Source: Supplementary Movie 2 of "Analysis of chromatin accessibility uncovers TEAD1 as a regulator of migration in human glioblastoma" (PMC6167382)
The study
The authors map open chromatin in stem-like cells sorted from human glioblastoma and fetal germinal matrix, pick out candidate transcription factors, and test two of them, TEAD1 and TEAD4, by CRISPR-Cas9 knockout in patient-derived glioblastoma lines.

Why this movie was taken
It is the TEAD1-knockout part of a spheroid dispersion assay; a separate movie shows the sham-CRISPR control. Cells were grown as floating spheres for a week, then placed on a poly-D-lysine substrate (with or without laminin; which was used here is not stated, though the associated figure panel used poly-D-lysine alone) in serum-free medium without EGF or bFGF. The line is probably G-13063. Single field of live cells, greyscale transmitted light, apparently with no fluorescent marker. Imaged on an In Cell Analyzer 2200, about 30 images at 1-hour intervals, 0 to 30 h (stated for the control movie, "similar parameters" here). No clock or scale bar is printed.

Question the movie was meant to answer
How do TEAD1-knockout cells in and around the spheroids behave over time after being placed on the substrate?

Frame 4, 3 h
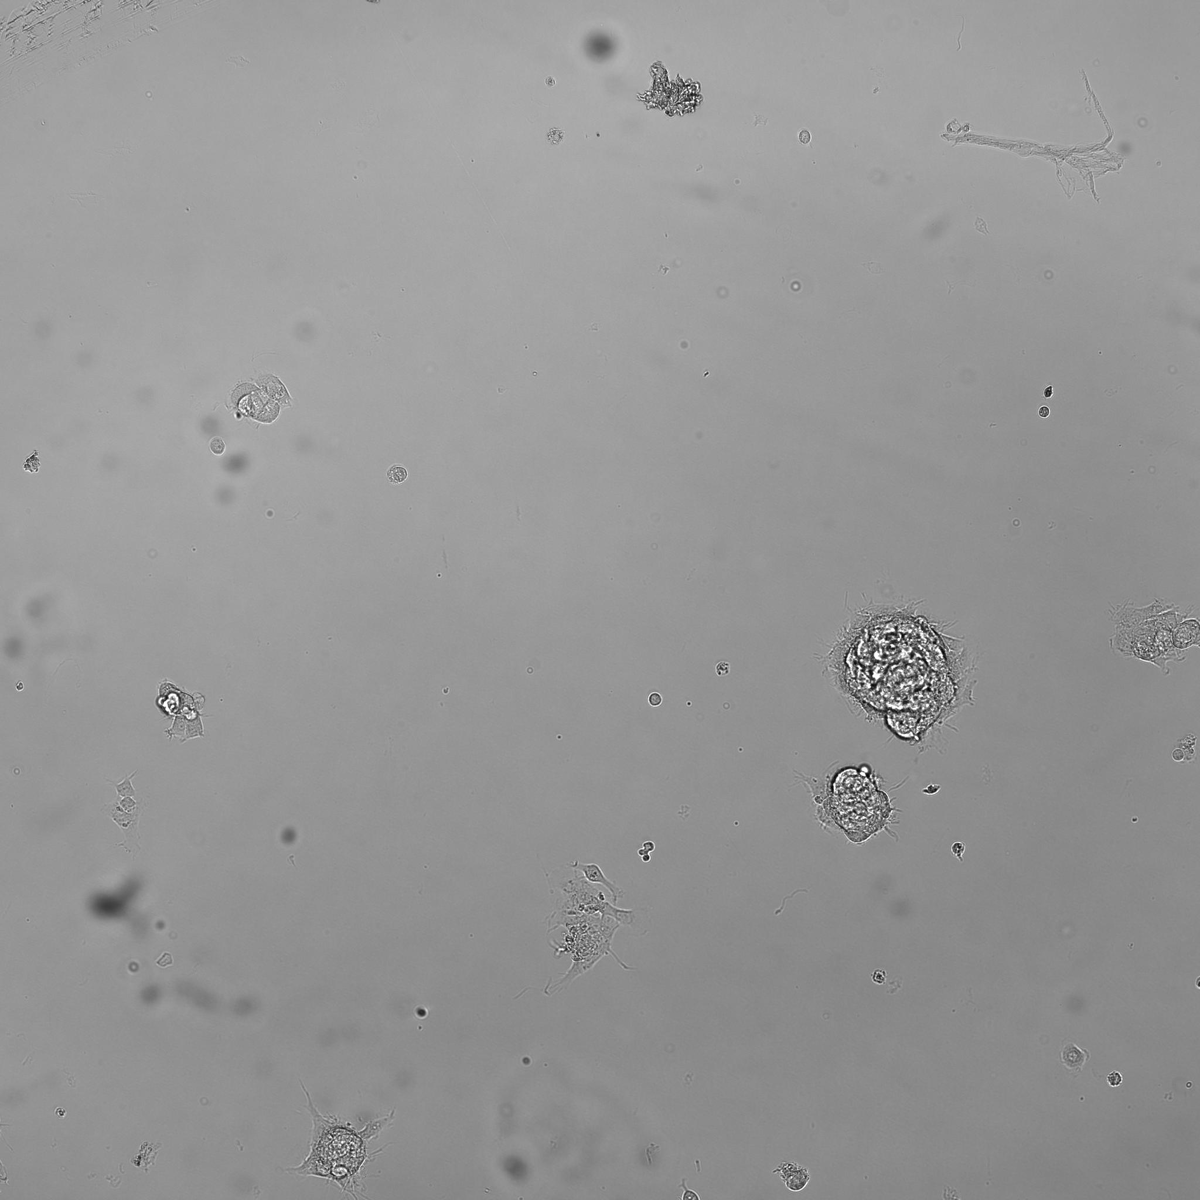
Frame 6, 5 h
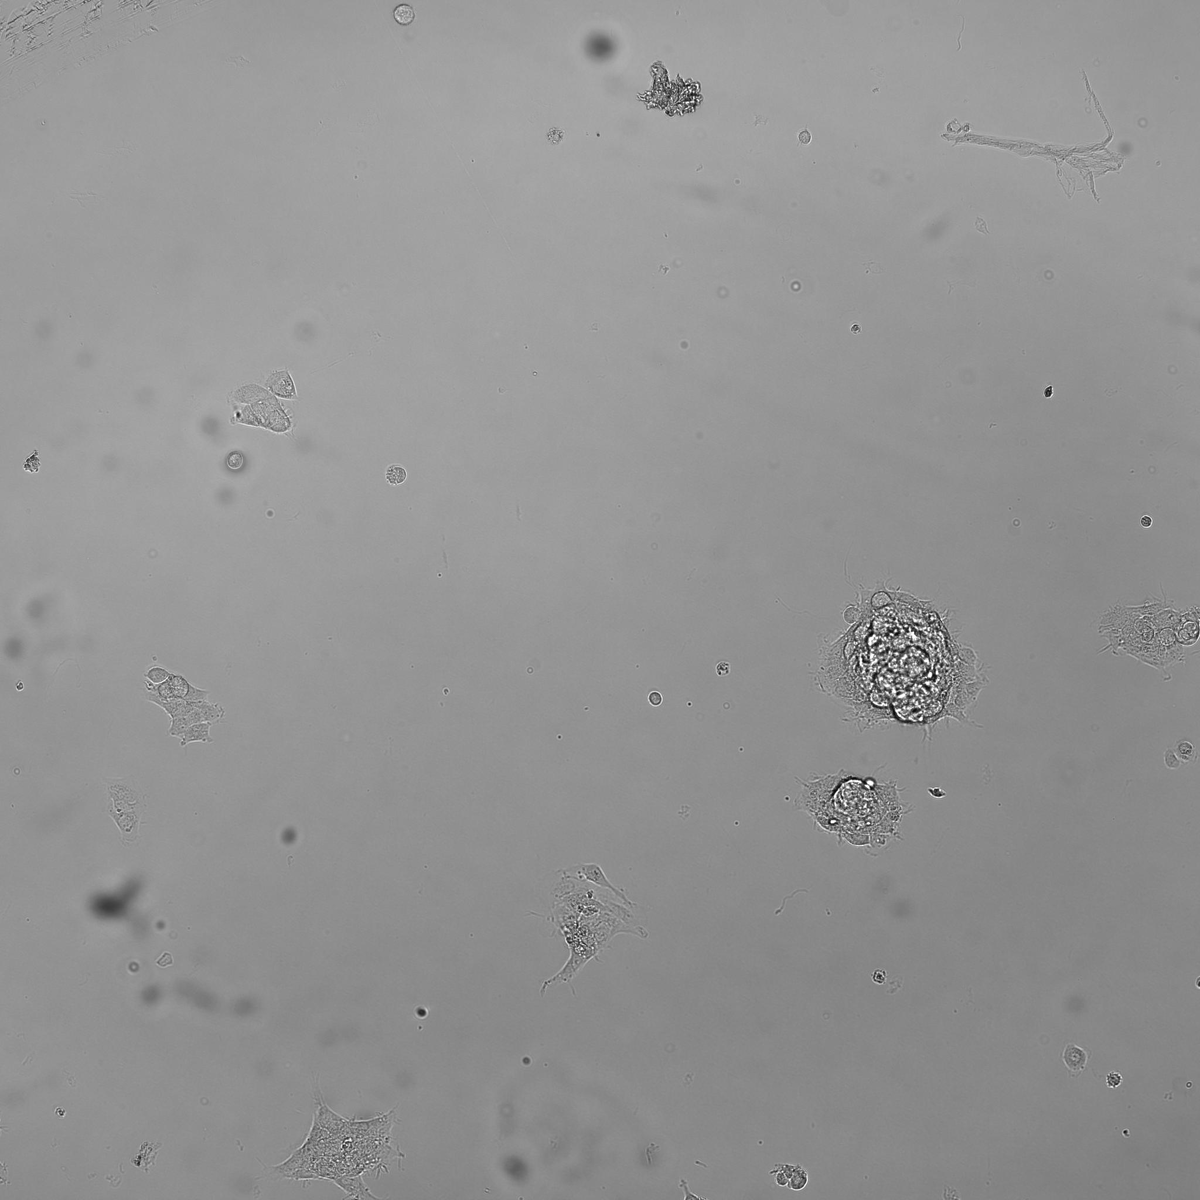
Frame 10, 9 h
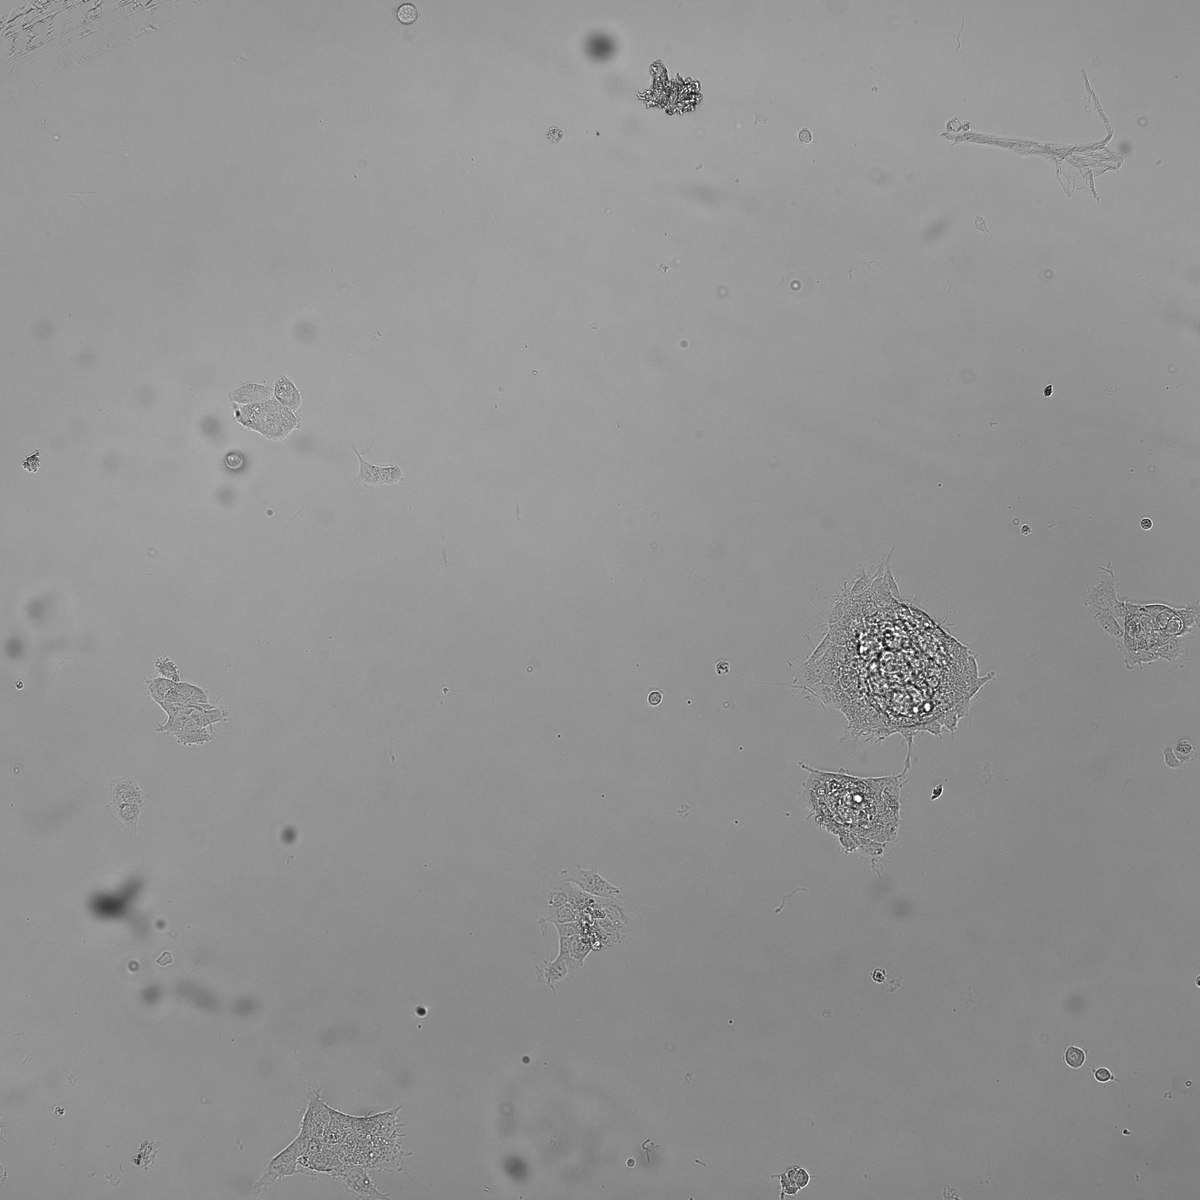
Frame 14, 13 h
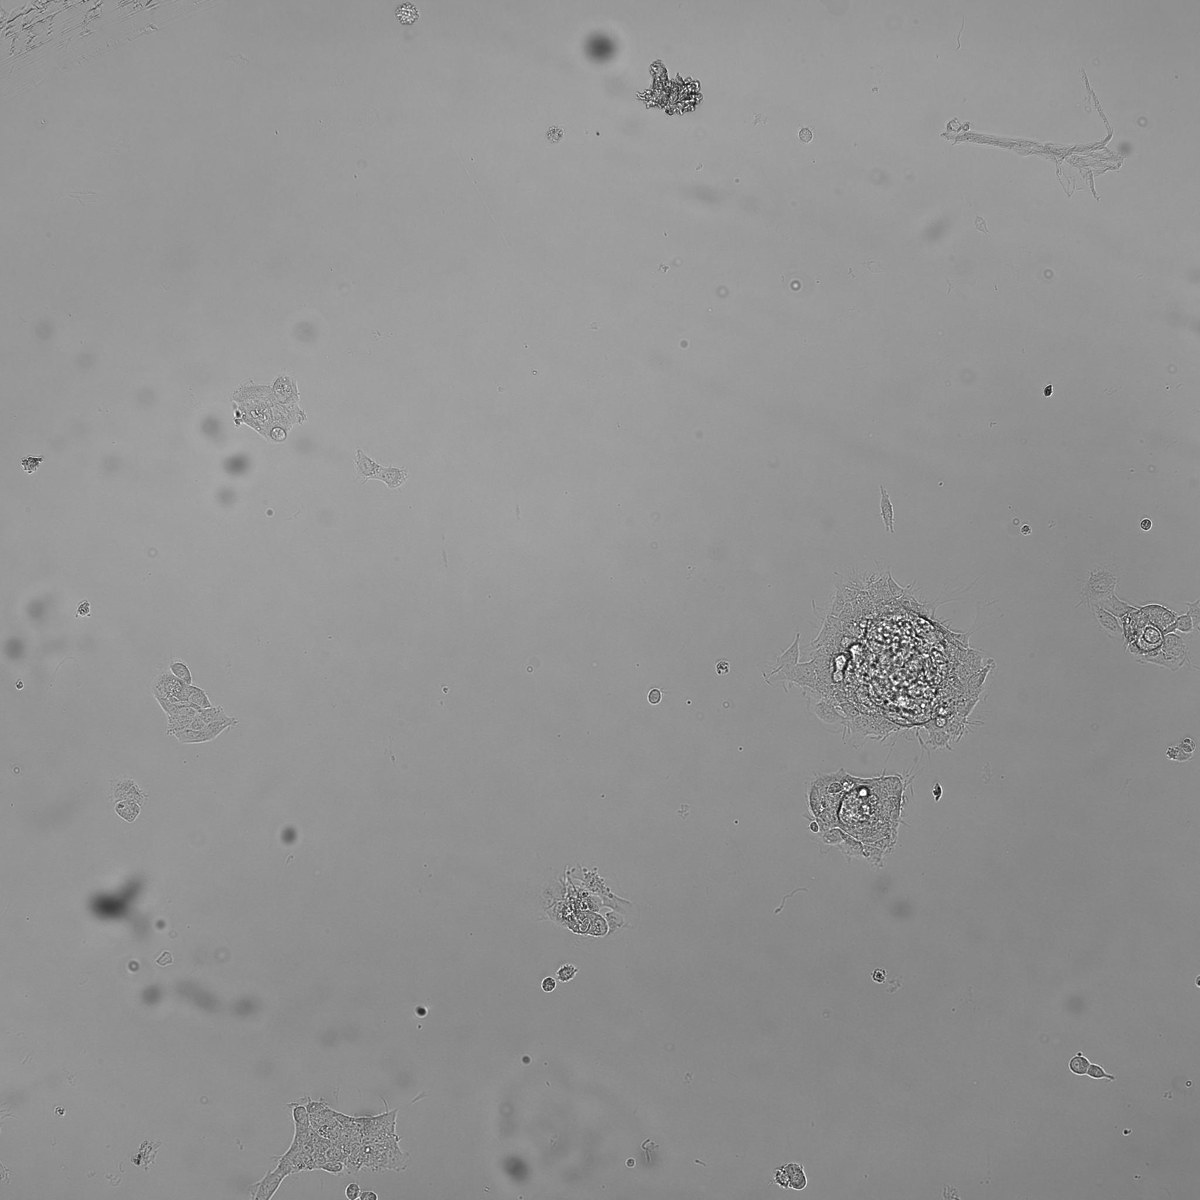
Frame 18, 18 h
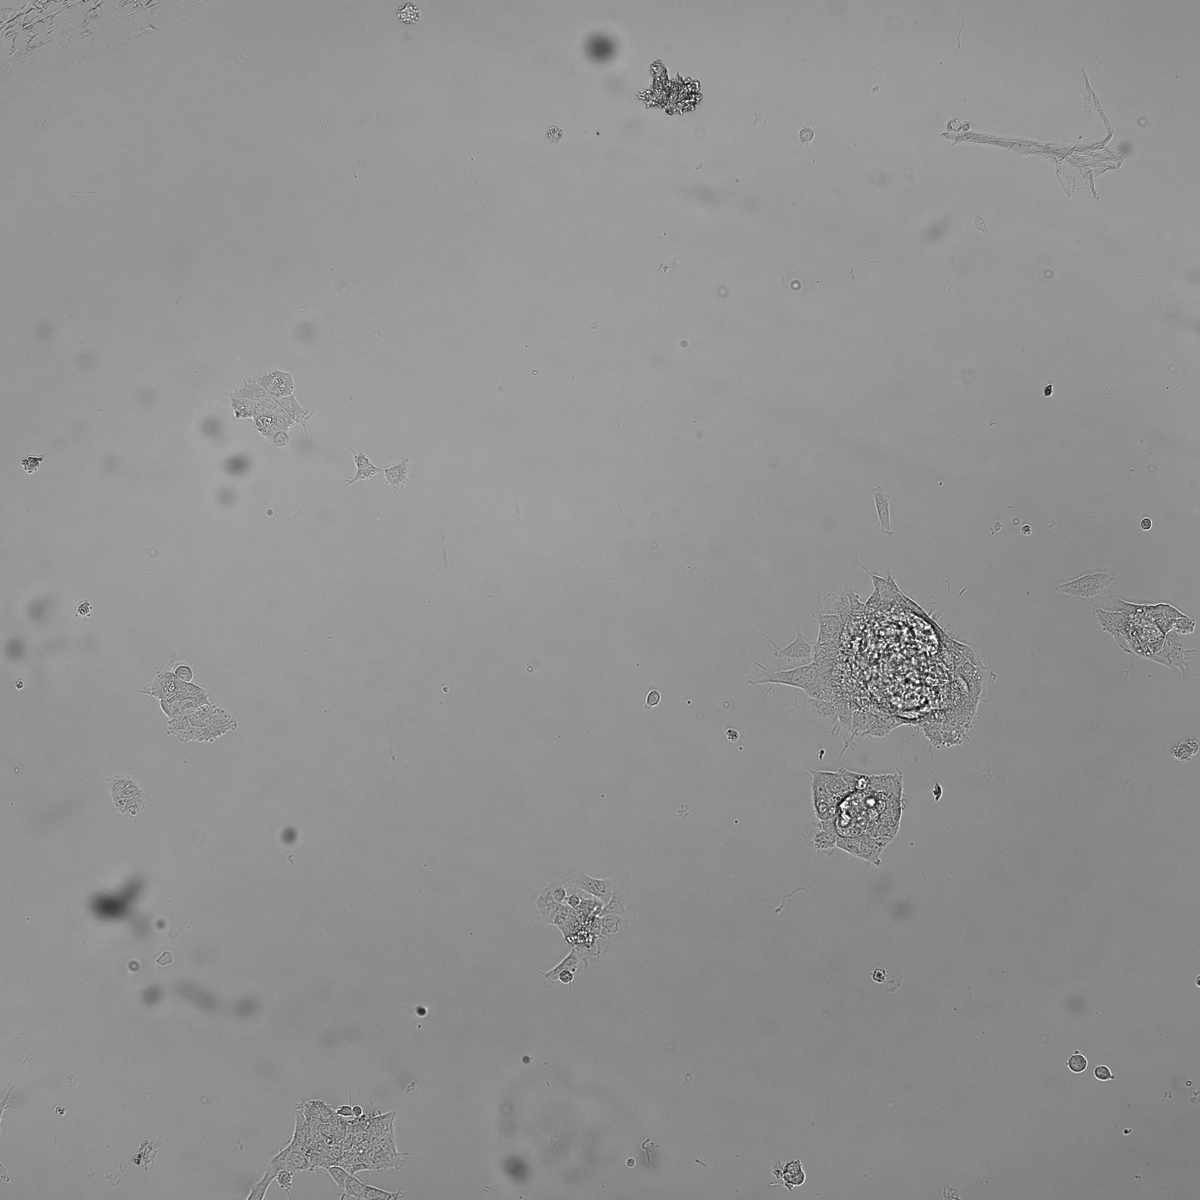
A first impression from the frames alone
Aggregates in one knockout culture split by size: small ones stay flat while the largest spreads, then heaps up again. Frames show the smallest spheroid losing its core by 5 h and staying mostly a flat sheet to 30 h. The middle one keeps a broad skirt. The largest spreads to about 9-18 h, then its skirt shrinks and its core becomes thicker and dark-rimmed from 21 h. A general adhesion defect should affect all three. In published active-wetting work on epithelial islands, larger islands tend to wet more readily, so the opposite order here deserves a look. My inference is that TEAD1 loss shifts the balance of cohesion, contractility and traction so that a three-dimensional cell reservoir recoils, while a thin sheet is stable. Only three aggregates are seen.

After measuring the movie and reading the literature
Knockout tumour clump spreads, then partly bunches up
In the one knockout movie, the largest of three tumour cell clumps keeps a thick centre that heaps up modestly late on, but the two smaller clumps change in the same direction, so a size rule caused by the knockout is not supported.

First the limits. There is one plain-knockout movie with one aggregate of each size. Size-sorted replicates, height, force and viability are missing, so the first reader's size-dependent contractility account cannot be tested here. No calls remain to view the Supplementary Fig. 5e images.

What is seen: the smallest of three aggregates becomes a sheet by about 5 h; the other two keep cores. The largest is flattest at about 12-15 h, and its core edge grows darker and sharper from about 20-23 h. Fixed debris keeps its contrast and position, so focus and drift do not explain it.

Measured late against mid-movie, the largest aggregate's roughness rises 12% and dark-rim pixels 14%. Its footprint is 98.5% of the earlier window and 4.7% below its peak. The skirt falls about 20% from its peak, mainly on the right (NE and SE); the upper left retracts and recovers, and the lower left does not shrink. This is a modest mounding with local skirt loss, not a general recoil.

The size contrast fails: roughness and dark pixels rise in three of three aggregates, and the smallest sheet folds and opens a hole. Size goes with how much core is left after spreading, one aggregate per size.

Other movies agree only partly. Large rescue aggregates keep a core in three of three, and the single measured sham spheroid, larger than any here, loses 76% of its core. For small rescue aggregates, three of four fall below half at a strict threshold but one of four at a looser one, and one gains. A comparable late rise occurs in one of three large rescue aggregates, the CDH11 one. A small CDH11-rescue aggregate may also re-mound, confounded by rounded cells.

The best reading is ordinary incomplete spreading of cohesive clumps of different volume under the paper's known dispersion defect, about 65%. Rounded or dying cells may contribute. Cause is untested.

The authors already describe attempted dispersal followed by retraction. Fig. 7b appears to use this field on laminin plus poly-D-lysine (inferred from debris); Fig. 3 and Fig. 7 report endpoint areas and no size comparison. Cohesion slowing GBM aggregate spreading is established in PMC3184095. What is left as new is small: in one aggregate, a nearly constant outer footprint while the core roughens.

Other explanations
1) Size-dependent active dewetting from altered cohesion, contractility and traction (first reader). For: core edge sharpens; NE and SE skirt narrow; NW retracts transiently. Against: footprint x0.985; 3 of 3 aggregates roughen, the smallest relatively as much as the largest; one aggregate per size. Needs blebbistatin, cadherin block, size series: none available. About 12%.
2) Rounding, blebbing or dying cells without growth factors raise roughness. For: bright round bodies and beaded cells; ballooned and rounded cells late in the AQP4 rescue. Against: much of the core keeps packed-cell texture. Needs a viability dye. About 15% as main cause, and it may contribute.
3) Contact between the largest and middle aggregates. Their low-threshold masks merge at frames 9-10, 13-14, 18-19 and 25-30, though that mask includes fine processes. Not excluded. About 5%.
4) Focus, drift or lamp change. Against: stable debris contrast and position. About 3%.

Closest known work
Nearest opened: PMC6167382 (source): same field and the described retraction; it lacks a time curve or size comparison. Nearest opened outside it: PMC3184095 (passages only): GBM aggregates on plastic spread like wetting drops, and more connected cells spread more slowly; same cohesion-limits-dispersal idea, no late heaping by size in the passages read. What is left as new: only the description that the outer footprint is nearly constant while the core roughens, in one aggregate.
Abstract only: PMC8786814 (traction versus contractility in wetting of cell clusters) and PMC11908352 (IRSp53 and active wetting); PMC8027678 (YAP-TEAD1 and focal adhesions) and PMC6896086 (SERPINE1 in GBM dispersal); opening PMC6896086 was refused because calls had run out. The original active-wetting size result was not found, so that premise is unchecked.

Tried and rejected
First segmentation merged the largest and middle aggregates; replaced with a fixed dividing line.
One script printed nothing.
Roughness counts do not separate height from rounded cells: in the 81 px AQP4-rescue aggregate, regrowth from 0 (frames 14-18) to 3,624 px is a ballooned and rounded cells, so not counted as heaping. The looser count in the smallest knockout aggregate rises 2,959 to 4,898 px although it is a sheet, for the same reason in part.
Count in the largest knockout aggregate at that threshold rises almost steadily to frame 23, not as a clean spread-then-heap curve.
A 91 px CDH11-rescue aggregate shows a dark mound at frames 21-24 after flattening: possible heaping in a small aggregate, confounded by rounded cells.
My earlier wording that several small rescue aggregates lose most of their core was too strong and is narrowed here; the sham loss is 76% from frame 1, 80% from frame 2.

